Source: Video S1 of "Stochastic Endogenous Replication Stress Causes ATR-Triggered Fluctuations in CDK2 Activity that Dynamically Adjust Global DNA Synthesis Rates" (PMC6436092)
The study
The authors use live single-cell imaging of human MCF10A cells, a non-transformed breast epithelial line, to follow CDK2 activity through the cell cycle and ask how it relates to replication stress and DNA synthesis.

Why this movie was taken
It follows one cell re-entering the cell cycle, without added drugs as far as the text indicates. Quiescence was induced by 48 h of mitogen starvation, then mitogens were added. Left: raw image of the CDK2 reporter DHB-Ven (a DNA helicase B fragment fused to mVenus), in greyscale. It is nuclear when unphosphorylated and moves to the cytoplasm when phosphorylated by CDK2. Green outlines mark the ring mask used for the cytoplasmic signal. Right: CDK2 activity (cytoplasmic/nuclear ratio) against hours since mitogen stimulation; the black dot marks the current frame, from about 8 h to about 23.4 h. Images were taken every 12 min. Scale bar probably 5 µm, as in the matching figure; the movie has no caption of its own.

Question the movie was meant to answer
How does CDK2 activity in a single cell change over time after mitogen stimulation?

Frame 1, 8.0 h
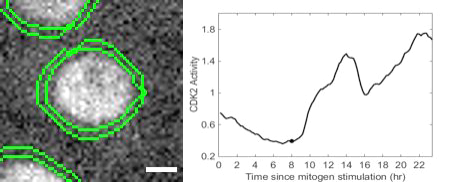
This is a human breast epithelial cell on its way out of quiescence, still before the G1/S transition, with CDK2 almost silent. From other work, mitogens signal through Ras–ERK to raise cyclin D. In this cell line after the same 48 h starvation, cyclin D–CDK4/6 phosphorylates Rb and releases E2F before CDK2 activity begins to rise (PMC9546874), while p27 and p21 hold cyclin E–CDK2 in check. Once CDK2 escapes these inhibitors it promotes origin firing, and later cyclin A–CDK2 sustains S phase. DHB-Ven reports that kinase activity: phosphorylation favours its export from the nucleus, and dephosphorylation lets it return, so the cytoplasmic/nuclear ratio tracks the balance of kinase and phosphatase.

At 8 h the reporter is concentrated in the nucleus and the cytoplasm is about two-fifths as bright, giving a ratio near 0.4: export is weak rather than absent. The parts of two neighbouring cells in view also keep it nuclear. The ratio fell from about 0.75 in the first 7 h and has just levelled off. That early decline could be fading residual activity or reporter re-equilibration after the medium change; the movie cannot separate these. Mitogens have therefore been present for hours without net CDK2 activation, consistent with a long preparatory G1. The question is whether activity, once it starts, climbs steadily or is interrupted when DNA synthesis begins.

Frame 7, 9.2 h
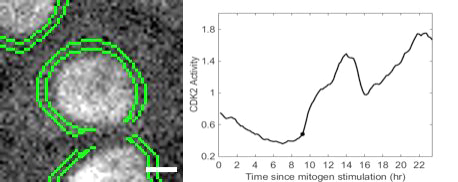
CDK2 is starting to escape its inhibition. The ratio barely moves until about 8.6 h, then bends upward and reaches roughly 0.48 at 9.2 h, the foot of the climb. DHB-Ven is still mostly nuclear, but the nucleus has lost about a tenth of its signal, mostly in the last half hour, as expected if the first reporter molecules are being phosphorylated and exported.

An accelerating rise after hours of near silence suggests positive feedback rather than cyclin E simply accumulating in proportion. In other work, active cyclin E–CDK2 marks p27 for destruction and so removes its own brake, a double-negative loop that makes activation switch-like (PMC4802413, in HeLa cells). That is probably what begins here. A second loop, in which CDK2 takes over Rb phosphorylation from CDK4/6, seems less likely so early, because in this cell line it needs high CDK2 activity (PMC9546874). Neither Rb nor p27 is visible, and DNA synthesis is not reported.

A neighbouring cell migrates up against this one, and the ring is cut where they meet. The upturn starts before that gap opens, and the nuclear dimming does not depend on the ring, so lost cytoplasmic sampling is unlikely to explain it.

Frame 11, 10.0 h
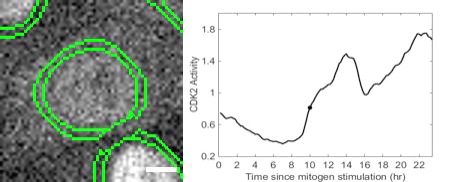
CDK2 has now committed to a fast rise: the cell's ratio goes from about 0.48 to 0.81 in 48 minutes, more than undoing the decline of the first 7 h. DHB-Ven drains from the nucleus frame by frame, losing about a third of its signal, and a faint haze gathers in the surrounding cytoplasm, as expected if phosphorylation is shifting the reporter toward export. The ratio is still below 1, so the switch is only partway.

The neighbour's nucleus stays bright throughout, so bleaching or focus drift cannot explain the loss. It also shows that timing is set cell by cell despite shared mitogens, probably by differences in cyclin E, p27 or p21 levels. The ring is cut beside that neighbour from 9.2 to 9.8 h, exactly the steepest part, and closes again at 10.0 h. Sampling does not create the rise, however: the nucleus dims regardless of the ring, and cytoplasm on the sides away from the neighbour brightens too.

The acceleration is confined to the foot. Since about 9.4 h the rise has been nearly constant, easing slightly in the last step, perhaps because the inhibitor brake is largely spent and cyclin supply now sets the pace. Whether replication has begun is not visible.

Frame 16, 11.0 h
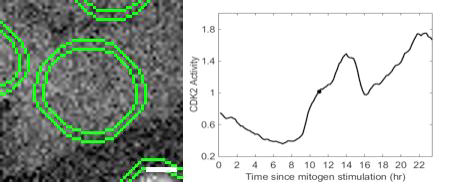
CDK2 activity keeps climbing, but at roughly half its earlier pace. The ratio goes from about 0.81 to just above 1, gaining 0.03 to 0.05 per 12 min step, so the easing at 10.0 h was the start of a real slowdown. DHB-Ven is now about equally bright in the nucleus and the surrounding cytoplasm, and the nuclear outline has almost dissolved.

The cell probably has substantial cyclin E–CDK2 activity, and in other work levels like this are often reached near S-phase entry. The slower gain could mean that the burst from p27 loss is over and cyclin supply now limits the rise. Inhibitory Wee1 phosphorylation of CDK2, or greater phosphatase activity, would look similar, as would reduced reporter responsiveness; the ratio cannot separate these.

The lower neighbour keeps its bright nucleus, whereas a cell arriving on the other side has a dim one like this cell's, so neighbours remain out of step. The slowing persists after the ring closes, so contact is unlikely to explain it.

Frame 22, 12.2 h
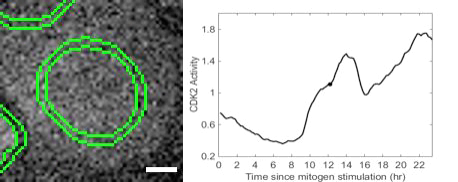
CDK2 activity has settled onto a shoulder, with activation only just outpacing whatever opposes it. The cell's ratio creeps from about 1.02 to 1.11 in 72 minutes, averaging under 0.02 per step, less than half the pace of the previous hour. DHB-Ven remains about as bright in the nucleus as in the nearby cytoplasm, dimming only slightly in both, so the reporter's distribution has hardly shifted. The ring stays complete, so sampling is unlikely to cause the slowing. A reporter ceiling is also unlikely, since the nucleus still holds plenty of reporter that could be exported.

A handover between cyclins could produce this pause. In other work, APC/C-Cdh1 keeps cyclin A low in G1 until Emi1 and CDK2 phosphorylation of Cdh1 shut it off at the end of G1 (PMC4802413). Cyclin E–CDK2 may be levelling off before cyclin A accumulates. Alternatively, early replication may already be restraining CDK2 through ATR–Chk1 and Wee1. Neither cyclins nor DNA synthesis is visible here. A neighbour with a bright nucleus comes into view as this shoulder ends, a cell with lower CDK2 activity.

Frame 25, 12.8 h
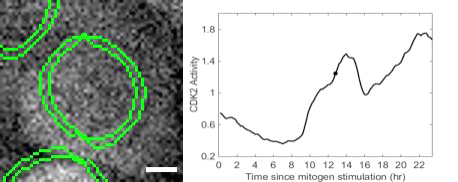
The cell's plotted CDK2 activity is speeding up again, so the shoulder looks like a pause rather than a plateau. The ratio goes from about 1.11 to 1.25 in 36 minutes, and each 12 min step is larger than the last (roughly 0.02, 0.04, then 0.07). DHB-Ven has not yet drained further from the nucleus, however. The nucleus is as bright as at the end of the shoulder, and it looks darker only than the bright cytoplasm on one side. The gain so far comes from the cytoplasmic side of the ratio.

That makes the cause uncertain. The bright-nucleus neighbour, still low in CDK2 activity, crawls in close beneath this cell, whose cytoplasm brightens toward that side while the opposite side does not. Local crowding or thickening could therefore explain much of this first step. Real export could contribute too, with newly made reporter going preferentially to the cytoplasm.

If the acceleration is real, it suggests a new source of activity or the lifting of a restraint. Cyclin A accumulating after APC/C-Cdh1 is switched off would fit the handover idea. Relief from Wee1 phosphorylation through Cdc25A would also fit, and the ratio cannot tell them apart.

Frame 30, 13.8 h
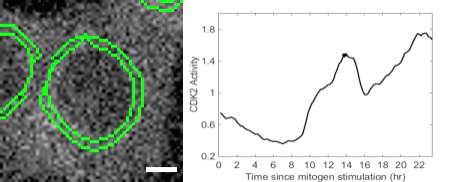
CDK2 activity is climbing strongly, and now the nucleus confirms it. The cell's ratio rises from about 1.25 to 1.47, mostly by 0.05 to 0.07 per 12 min step at first and only about 0.02 in the last. DHB-Ven drains from the nucleus, which loses about a third of its signal and becomes darker than at any earlier point, while the cytoplasm stays about level. This shows real redistribution and makes the reacceleration after the shoulder more than an effect of crowding. The bright-nucleus neighbour also moves out of view early on while the climb persists. The neighbour pressing in on the other side, also with a dark nucleus, interrupts the ring only locally, and the nuclear dimming does not depend on that sampling.

The slower last step could mean that cyclin supply is levelling off or that opposition is building. Candidates are Wee1 phosphorylation promoted by ATR–Chk1, p21, or phosphatases acting on the reporter; a reporter nearing depletion in the nucleus would look similar. If replication has begun, its own stress signalling could supply this restraint, but neither DNA synthesis nor checkpoint activity is visible.

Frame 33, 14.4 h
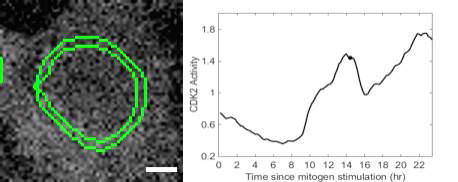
CDK2 activity has stopped rising and now hovers at its first peak, with kinase and opposition close to balance. The cell's ratio tops out near 1.49 at 14.0 h, slips to about 1.45 at 14.2 h and barely changes by 14.4 h. DHB-Ven remains depleted from the nucleus, which is as dark as at the peak, so CDK2 is far from off and reporter has not begun to return.

The small slip comes instead from the cytoplasm, which dims, most of all on the upper side where bare space now lies close to the nucleus. The dark-nucleus neighbour pulls away and the ring closes at 14.2 h, so cell spreading and altered sampling probably account for much of it. They would not explain the end of the climb, which was already slowing.

Loss of cyclin E in S phase could halt the gain, as could early ATR–Chk1 restraint acting through Cdc25A and Wee1. In other work, basal ATR–Chk1 activity in an unperturbed S phase prevents premature origin firing (PMC12219636). Whether replication is under way here is not visible.

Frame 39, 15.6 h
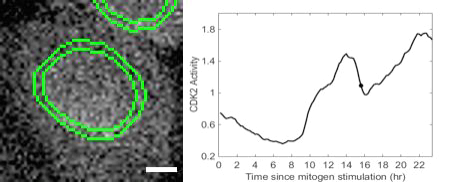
CDK2 activity is now being actively pulled down. The cell's ratio holds near 1.43 until 14.8 h, then drops to about 1.09 by 15.6 h, with steps growing from roughly 0.05 to around 0.1 per 12 min. DHB-Ven refills the nucleus, which again matches or slightly outshines the cytoplasm, so dephosphorylation and return now outpace export.

This fall, about as fast as the first activation, suggests a switch-like brake rather than fading cyclin supply. ATR–Chk1 signalling from stressed forks, removing Cdc25A so that Wee1 phosphorylation wins, would fit and would curb further origin firing. Induced p21, rapid cyclin E destruction or higher phosphatase activity could do the same; none is visible. Mitotic cyclin loss is excluded, because the nucleus stays intact and the cell does not divide.

A neighbour crowds in from above, and the nucleus becomes about a fifth smaller in outline, mostly after 15.0 h. That compaction would concentrate nuclear reporter and probably exaggerates the fall, but the nucleus brightens by more than half, too much for shrinkage alone. The ring is notched only briefly at 15.0 h, so lost sampling cannot explain the sustained fall.

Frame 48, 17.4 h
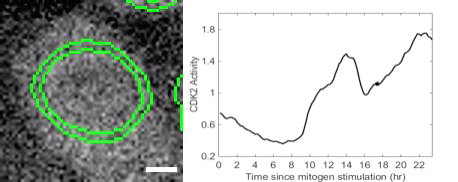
The brake on CDK2 has proved partial and reversible. The cell's ratio bottoms out near 0.98 at 16.0–16.2 h, far above the 0.4 of its near-silent state, then climbs to about 1.11 by 17.2 h and holds there at 17.4 h. DHB-Ven is brightest in the nucleus at the trough, then evens out with the cytoplasm. This recovery is much slower than the fall.

The rebound is less certain than the fall. The nucleus enlarges by about a fifth from the trough as the upper neighbour withdraws, enough to account for its slight dimming by dilution or flattening. What argues for renewed export is the cytoplasm, which brightens by roughly a tenth while the nucleus does not. The ring is pinched only at 16.0 h, after most of the fall, so sampling does not explain the turnaround.

A dip that reverses itself fits negative feedback: CDK2-driven origin firing may stress forks, ATR–Chk1 then restrains CDK2, and fewer new origins let the stress and checkpoint ease. Rising cyclin A could also lift activity, as could loss of p21, which in other work CRL4-Cdt2 keeps very low during S phase (PMC5364389). Return to quiescence through sustained p21 now looks unlikely. Replication and checkpoint signalling remain unseen.

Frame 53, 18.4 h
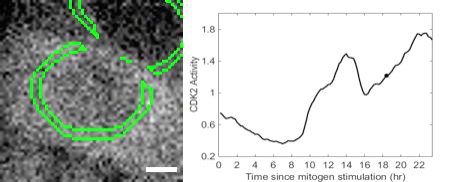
The cell's plotted CDK2 activity resumes its recovery after a short pause, at a slow, steady pace. The ratio stays near 1.11 until 17.6 h, then gains about 0.03 per 12 min step to reach roughly 1.22 by 18.4 h, about a third of the steepest pace of the first activation. DHB-Ven is now slightly dimmer in the nucleus than in the nearby cytoplasm, mainly because the cytoplasm has brightened; the nucleus ends about as bright as it began.

This even climb looks more like gradual supply, probably cyclin A accumulating, against a lingering restraint such as Wee1 phosphorylation than another positive-feedback burst. If so, new and exported reporter is building up in the cytoplasm. Neither cyclin A nor replication is visible.

A neighbour with a much darker nucleus pushes in and opens the ring from 17.8 h, just as the rise resumes, and the cytoplasm brightens most on the side beside it. Uneven sampling and local thickening could therefore produce much of this small gain, so this hour alone is weak evidence for rising kinase activity.

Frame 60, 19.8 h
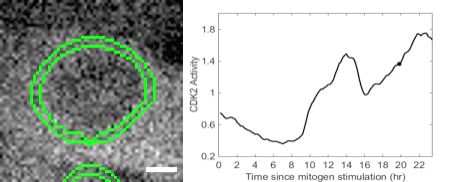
CDK2 continues its slow recovery and is nearing the level at which it was braked before. The cell's ratio goes from about 1.22 to 1.37 in 84 minutes, fastest between 18.8 and 19.2 h, then mostly 0.01 to 0.02 per 12 min step. DHB-Ven is now clearly dimmer in the nucleus than in the cytoplasm, so its distribution again favours export. The cell passed this same ratio near 13.2 h at more than twice the pace, so similar activity is now being reached under different conditions.

That fits a gradual supply of cyclin A–CDK2, probably against residual Wee1 phosphorylation, with less replication stress per unit of CDK2 activity if many origins have already fired. Cyclins, forks and checkpoint signalling remain unseen.

The nucleus also grows, its outline covering clearly more area than before the dip. Growth would fit advancing S phase, while flattening as the neighbour leaves would look the same; either could account for part of the nuclear dimming. The dark-nucleus neighbour withdraws and the ring closes by 19.2 h, so its return may exaggerate the quickest gain. The ratio keeps rising afterwards and the nucleus stays dark, so uneven sampling cannot account for the recovery.

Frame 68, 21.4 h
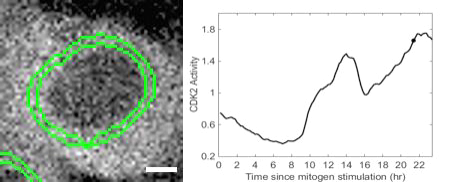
CDK2 activity passes the level at which it was first checked, and this time no brake engages. The cell's ratio goes from about 1.37 to 1.66, crossing the earlier peak of 1.49 around 20.4 h. It briefly slows to 0.01 to 0.02 per 12 min step until 20.8 h, then rises by about 0.03 to 0.05 per step. DHB-Ven now shows its strongest contrast between a dark nucleus and a bright cytoplasm all round, so high CDK2 activity alone does not trigger the fall.

The nucleus dims until about 20.4 h, which supports real export. Afterwards it brightens slightly, never as dark as at the first peak, and the later gain comes from a much brighter cytoplasm. New reporter accumulating mainly in the cytoplasm would fit sustained kinase activity; cell thickening could add to it.

The earlier brake may have depended on replication state. If most origins have now fired, the same activity would create fewer stressed forks and less ATR–Chk1 signalling. The first fall could equally have been a chance episode of stress that has not recurred. Cyclin A–CDK2 probably drives the rise. In other work DHB reports the joint activity of cyclin E/A with CDK1 or CDK2 (PMC9546874), so in late S or G2 the ratio may not report CDK2 alone. Replication stage remains unseen.

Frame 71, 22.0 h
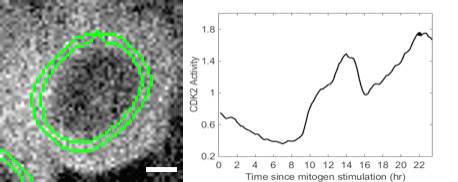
CDK2 activity reaches its second, higher peak, and the long recovery comes to a stop. The cell's ratio still gains about 0.04 per 12 min step, from roughly 1.66 to 1.74 by 21.8 h, then holds there at 22.0 h. DHB-Ven stays strongly depleted from the nucleus, whose brightness hardly changes, while the cytoplasm still brightens a little; phosphorylation and dephosphorylation are now close to balanced at a distribution that favours the cytoplasm.

The stop could be a true balance, with cyclin A–CDK2 no longer increasing or Wee1 holding part of the pool inactive, as in G2 in other work. It could also be the reporter's ceiling: this is about the highest value on the trace, so unlike at the first peak, saturation cannot be excluded. Any CDK1 contribution would also be hidden here.

The cell shifts and its nucleus becomes slightly more upright, but the nuclear outline stays intact and the cell remains spread, so this is not mitosis. The ring is complete as the ratio climbs and notched slightly at 22.0 h, after the rise had stopped.

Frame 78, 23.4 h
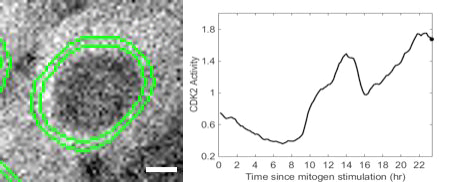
CDK2 activity holds at its second plateau and then eases slightly as the movie ends. The cell's ratio stays at about 1.72–1.75 until 22.8 h, then slips in small, same-direction steps to just under 1.7 at 23.4 h, far slower than the fall after the first peak. DHB-Ven remains strongly depleted from the nucleus relative to the cytoplasm, so this is not yet a second brake.

The nucleus itself brightens by roughly a fifth over the interval while the cytoplasm around it does not fade, so thinning of the cytoplasm is not the cause. A little reporter may be returning, through a mild rise in Wee1, p21 or phosphatase activity. The bare space beside the cell also fills with cytoplasm, its own or a neighbour's; signal added over nucleus and cytoplasm alike would lower the ratio in the same way. The ring is notched at 23.0–23.2 h, but the ratio is still falling after it closes. The nucleus stays intact, so mitotic cyclin A destruction is unlikely, and division is not seen.

Overall, CDK2 switched on, was partly restrained, then recovered to a higher level. Transient restraint by replication stress fits, but the ratio alone does not prove it.

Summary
Mitogens drive this breast epithelial cell out of quiescence. From other work, cyclin D–CDK4/6 begins Rb inactivation before CDK2 rises (PMC9546874), cyclin E–CDK2 removes its own p27 brake (PMC4802413), and cyclin A–CDK2 later sustains S phase. The cell's DHB-Ven distribution reports the balance between kinase and phosphatase. At 8.0 h the reporter is nuclear and the ratio is near 0.4, so CDK2 is almost silent. Activity turns up from about 8.6 h, climbs steeply after 9.2 h, slows onto a shoulder of 1.0–1.1 at 11–12.2 h, then accelerates to a first peak of about 1.49 at 14.0 h. After 14.8 h it falls quickly to about 0.98 at 16.0–16.2 h as reporter returns to an intact nucleus. It then recovers slowly, passes the first peak near 20.4 h, reaches about 1.75 at its second plateau (21.8–22.8 h) and eases to just under 1.7 by 23.4 h. The nucleus shrinks during the dip and later grows larger than before. Checkpoint restraint through ATR–Chk1 and Wee1 probably explains the dip, but replication, checkpoint signalling and cyclins are unseen. The cell does not divide.

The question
The movie answers this clearly for one cell: CDK2 activity does not rise steadily. It stays low for hours, switches on, peaks, drops partway, then recovers more slowly to a higher level. Reporter location supports the main swings: nuclear at 8.0 h, even at 11.0–12.8 h, drained from the nucleus by 13.8–14.4 h, returned at 15.6–16.2 h, and depleted relative to the cytoplasm again at 19.8 and 23.4 h. The first rise and the fall are best supported, because the nuclear signal itself changes greatly. The recovery is softer evidence: the nucleus enlarges, neighbours press in, and much of the gain is cytoplasmic brightening. The ring is open during the steepest first climb (9.2–9.8 h) and part of the recovery (17.8–19.0 h), but nuclear dimming supports the former and continued rise after closure the latter. The first 8 h are known only from the plotted trace, and late values may include CDK1 or reporter saturation. Why activity falls, and whether other cells behave alike, remain unanswered.

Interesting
First, CDK2 is braked at about 1.49 but later passes that level without a similar fall. The brake may depend on replication stage, with fewer stressed forks once many origins have fired, or the fall may be a chance burst of stress that did not recur. The asymmetry is clear in this cell; the cause is a guess. Imaging DHB with PCNA in many cells and adding ATR, Chk1 or Wee1 inhibitors at the first peak would test it, alongside p21-null cells.

Second, activation pauses at 11–12.2 h and then accelerates. This could be a handover from cyclin E to cyclin A as APC/C-Cdh1 switches off. The first step of the acceleration coincides with a neighbour's approach and is ambiguous, but the nucleus drains strongly after 12.8 h. One cell cannot show that the shoulder is general. An APC/C-Cdh1 reporter and tagged endogenous cyclins, followed in many cells, would test it.

Third, some neighbours sharing the same mitogens keep bright nuclei while this cell activates CDK2, and others already have dark ones. Inherited p27, p21 or cyclin D levels may set the timing. The difference is clear, though few neighbours are seen and only partly. Live p21 or p27 reporters could test whether starting levels predict onset.

